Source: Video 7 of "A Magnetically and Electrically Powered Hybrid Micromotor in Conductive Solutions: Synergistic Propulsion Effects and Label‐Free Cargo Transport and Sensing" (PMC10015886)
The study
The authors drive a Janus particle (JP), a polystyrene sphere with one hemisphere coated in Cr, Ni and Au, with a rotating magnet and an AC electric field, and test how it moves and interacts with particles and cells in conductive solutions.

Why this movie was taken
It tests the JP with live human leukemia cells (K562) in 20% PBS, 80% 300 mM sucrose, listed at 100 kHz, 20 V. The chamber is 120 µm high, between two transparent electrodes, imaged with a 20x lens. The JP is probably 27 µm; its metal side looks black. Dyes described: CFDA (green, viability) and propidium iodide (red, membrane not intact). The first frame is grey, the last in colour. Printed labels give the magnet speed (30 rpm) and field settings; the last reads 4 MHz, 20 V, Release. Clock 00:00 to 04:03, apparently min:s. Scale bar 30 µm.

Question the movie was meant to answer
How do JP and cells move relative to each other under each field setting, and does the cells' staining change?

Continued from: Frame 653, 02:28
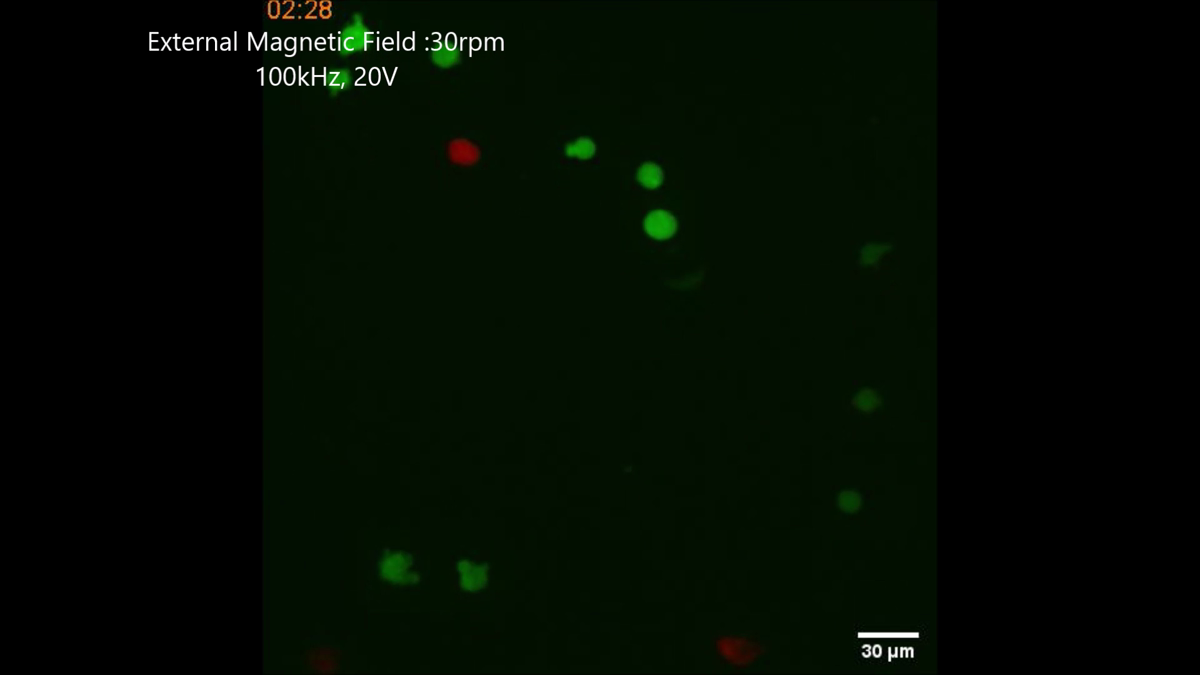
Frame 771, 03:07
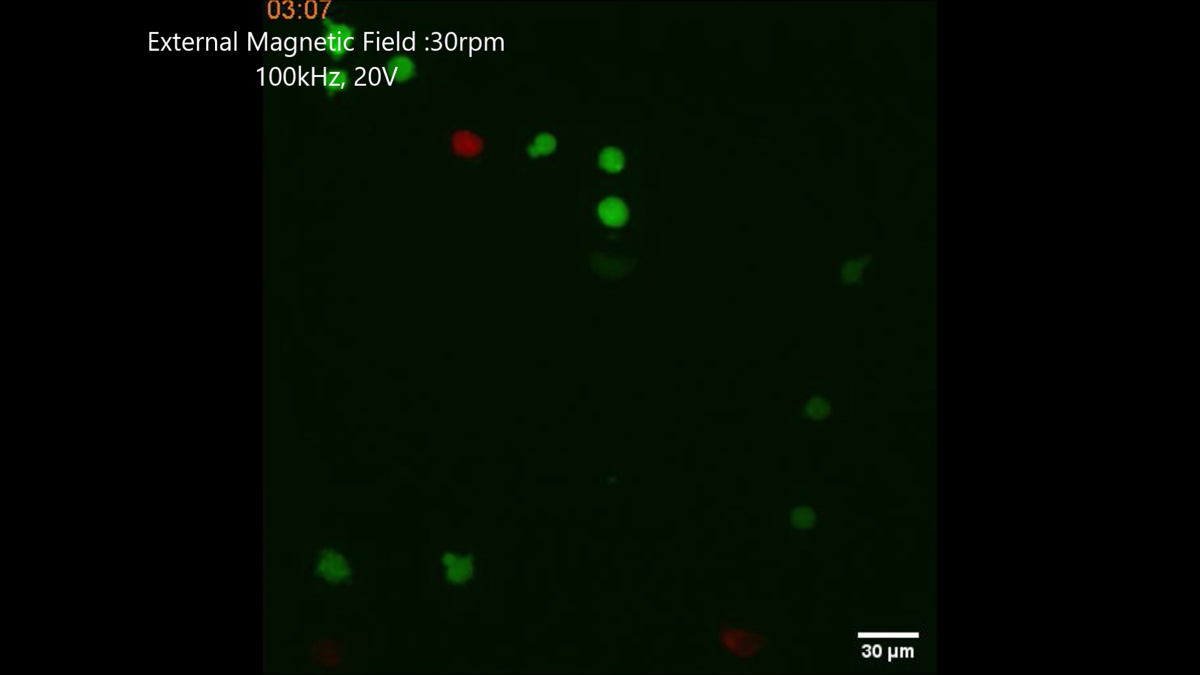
The Janus particle keeps its cell and slides around it, while drift probably carries the pair. The held cell ends about 24 µm away, but unevenly, with a short backward step near 02:38. Free cells move 8 to 32 µm, mostly the same way, including about 25 µm for the two dim round ones far away. The particle covers more, about 35 µm, so it does not merely drift. The ghost cell shifts only about 5 µm, nearly all as the move of the viewed area finishes, so it probably sticks to the floor.

Through about 02:42 the cell sits roughly 40° off the middle of the metal face; by about 02:46 the particle has swung behind it and its half-disc faces almost directly away from the cell. Their centres stay about 21 to 23 µm apart, consistent with contact against the metal hemisphere. In a vertical field the sides of a polarized conductor are weak-field places, and an intact cell at 100 kHz in 20% PBS should seek them, so this position favours negative dielectrophoresis over attraction to the strongest field.

The round neighbour varies between about 24 and 30 µm from the held cell, neither recruited nor expelled. Shared drift explains much of this without repulsion. CFDA is retained, and no additional cell becomes propidium iodide-positive, so prolonged holding has not visibly permeabilized the cell.

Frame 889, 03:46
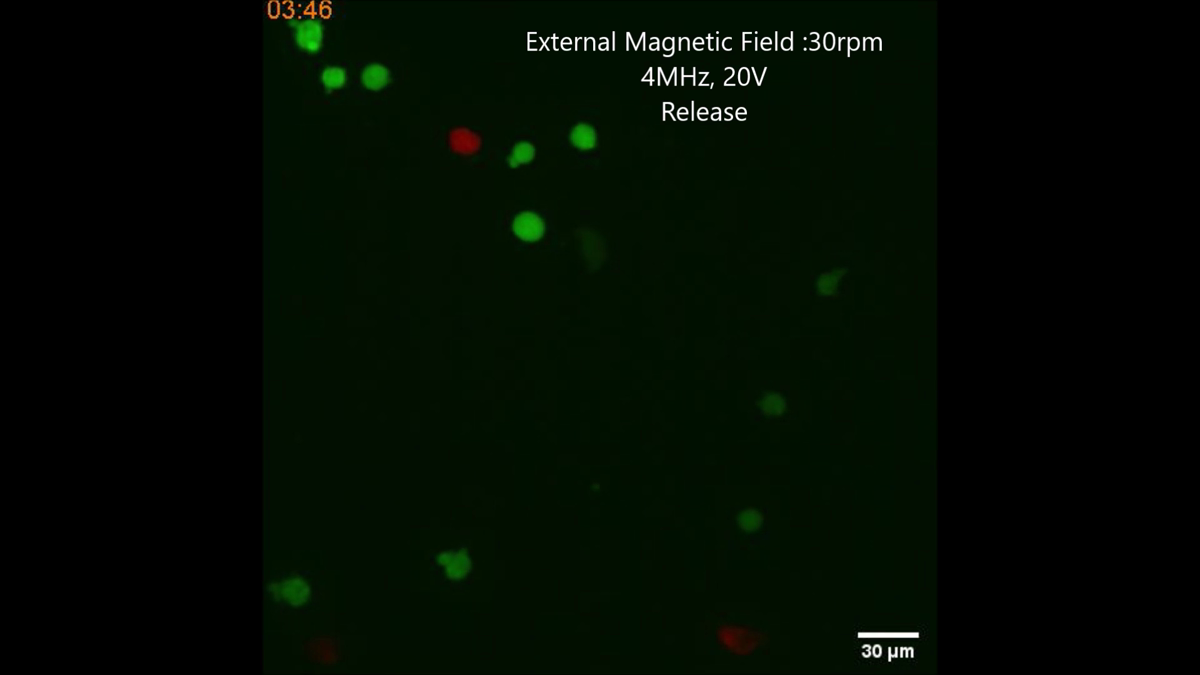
The captured cell is now released after the setting changes to 4 MHz. No field setting is printed from 03:10 to 03:18, yet the cell stays near contact, and it remains so through the first seconds of the 4 MHz label. Near 03:27 the particle turns, so its metal face no longer points squarely at the cell. A gap of about 4 µm opens by 03:30, but closes again by 03:34 as the cell moves with the steered particle. The cell then dims alone for a moment, probably lifting, and moves about 22 µm away while the particle goes about 12 µm in another direction and free cells shift roughly 1 to 9 µm. The final gap is about 7 µm, so drift alone is unlikely and permanent sticking is ruled out.

At 4 MHz the field should bypass the membrane and reach the cytoplasm. For 20% PBS a rough estimate has the cell strongly seeking weak field at 100 kHz, but only weakly so at 4 MHz, or seeking strong field instead if its cytoplasm is conductive enough. Either change would empty a weak-field pocket beside the metal. The turn and the water dragged by the particle may have helped.

The round neighbour separates too, from 26 to about 52 µm. The released cell retains CFDA without detectable propidium iodide, so its membrane has not visibly failed.

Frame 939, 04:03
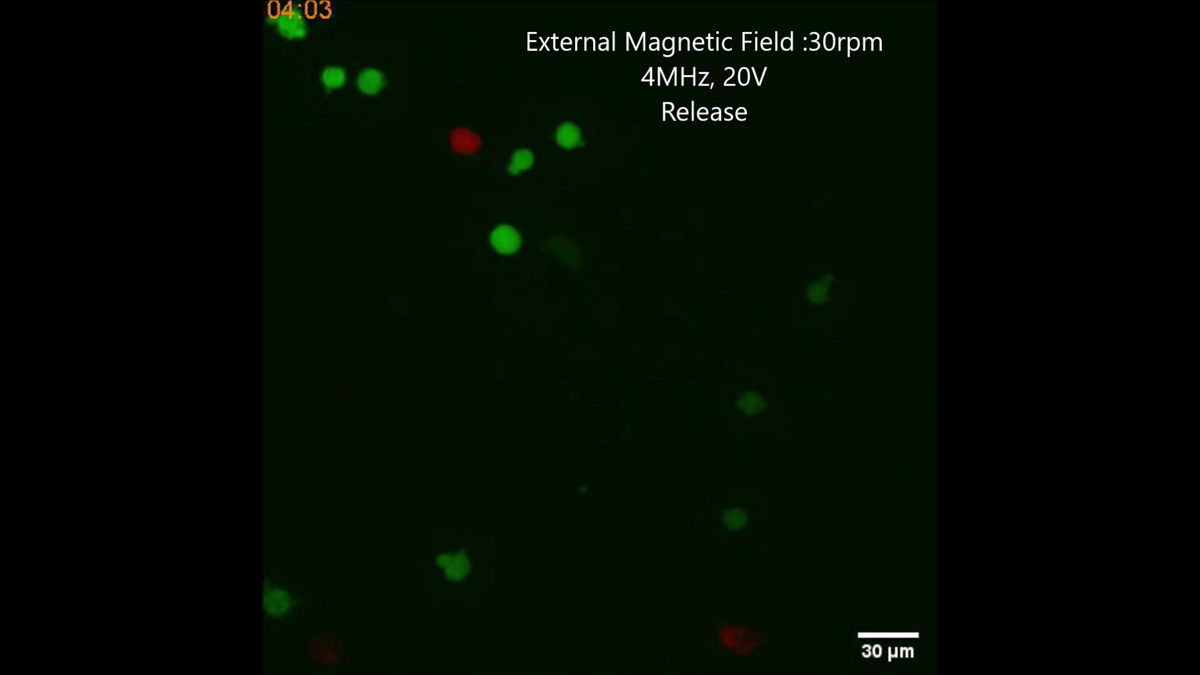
The released cell stays free, but it no longer retreats from the Janus particle: the two now travel much the same way, about 13 and 14 µm. Most free cells shift about 3 to 10 µm, several in a similar direction, so drift accounts for part of this. The extra motion may come from the particle, probably still rolling, pushing water or repelling the cell ahead of it. A gap of several micrometres seems to persist, though the particle's turning, half-hidden body makes it uncertain. Dielectrophoresis weakens steeply with distance, so a cell only needs to clear the particle's immediate surroundings to escape.

The cell stays round without the earlier tumbling, consistent with a doublet standing end-on once away from the particle's distorted field. It also moves farther from its round neighbour, from about 52 to 60 µm. It retains CFDA and no cell newly becomes propidium iodide-positive, so capture, transport and release caused no visible membrane failure; delayed injury remains untested.

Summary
K562 cells grow unattached, so local forces can move them. The rotating magnet steers the Janus particle, which distorts the AC field around itself. How a cell responds depends on how its thin membrane, its cytoplasm and the medium polarize at each frequency.

From 00:00 to 00:15 the approaching particle displaced a bilobed cell before contact, probably through the water. Once 100 kHz was on, elongated cells became round in outline by about 00:31, probably by standing up along the vertical field. The cell followed the particle sideways by 00:45. It was then carried, tumbled and swung around the particle until at least 03:07, staying near contact on the metal side, although drift explains much of the later travel. Negative dielectrophoresis, with the cell in weak field beside the metal, is the likeliest hold: an intact membrane at 100 kHz in 20% PBS should be repelled from strong field, and similar particles hold capsules on the metal side this way in more conductive salt solutions (PMC12168594). After the switch to 4 MHz at 03:18 a small gap opened and closed; the cell left for good after about 03:34 and was still free, with a gap of several micrometres, at 04:03. It retained CFDA throughout the fluorescence recording.

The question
The movie answers this partly. With the magnet alone, the particle approaches and captures nothing (00:00). At 100 kHz, 20 V, one cell follows it (00:45) and remains beside it (02:04, 02:28). At 4 MHz, 20 V, the cell leaves (04:03), moving more than its free neighbours do, so it was not permanently stuck. The sequence supports frequency-controlled capture and release, but it is one cell and one cycle, with drift, particle turning and magnetic rotation continuing. Two other movies of the paper agree: in full PBS a live cell is held on the dark metal side, and labels say cells are not trapped without the field and are repelled from the dielectric side; in 10% PBS at 1 MHz, where the membrane shields less, intact cells are labelled as not trapped.

Staining shows no lasting change: from the colour view at 00:45 to 04:03, the cell keeps CFDA without detectable propidium iodide, and no cell visibly converts. Its brief dimmings were not shared by free cells and recovered, so they probably show lifting. Staining before the field and delayed injury were not recorded.

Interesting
1. Two propidium iodide-positive cells move only about 2 µm after the view settles near 02:30, while several CFDA-retaining cells drift about 30 to 60 µm by 04:03. Dead cells may adhere to the floor, or leaky membranes may alter the field's action on them. One blebbed CFDA-retaining cell moved only about 10 µm, so the link to membrane state is uncertain. Test: track both classes with the field on and off, on non-adhesive coatings.

2. Strongly blebbed cells keep CFDA and exclude propidium iodide for over three minutes. They may be in early apoptosis or responding to the medium; blebs at 00:00 precede the labelled electric field. Confidence in intact membranes is good, in apoptosis low. Test: annexin V and caspase reporters, with matched full-PBS and sucrose controls.

3. The round neighbour stayed about 20 to 30 µm from the held cell from about 01:55 to 03:18 yet never joined it. Two cells polarized alike and side by side repel, whereas a cell polarized against the field and metal polarized with it attract, which could limit capture to one. Shared drift could also explain the spacing, so confidence is low. Test: vary voltage and cell density, and track pairs without the particle.

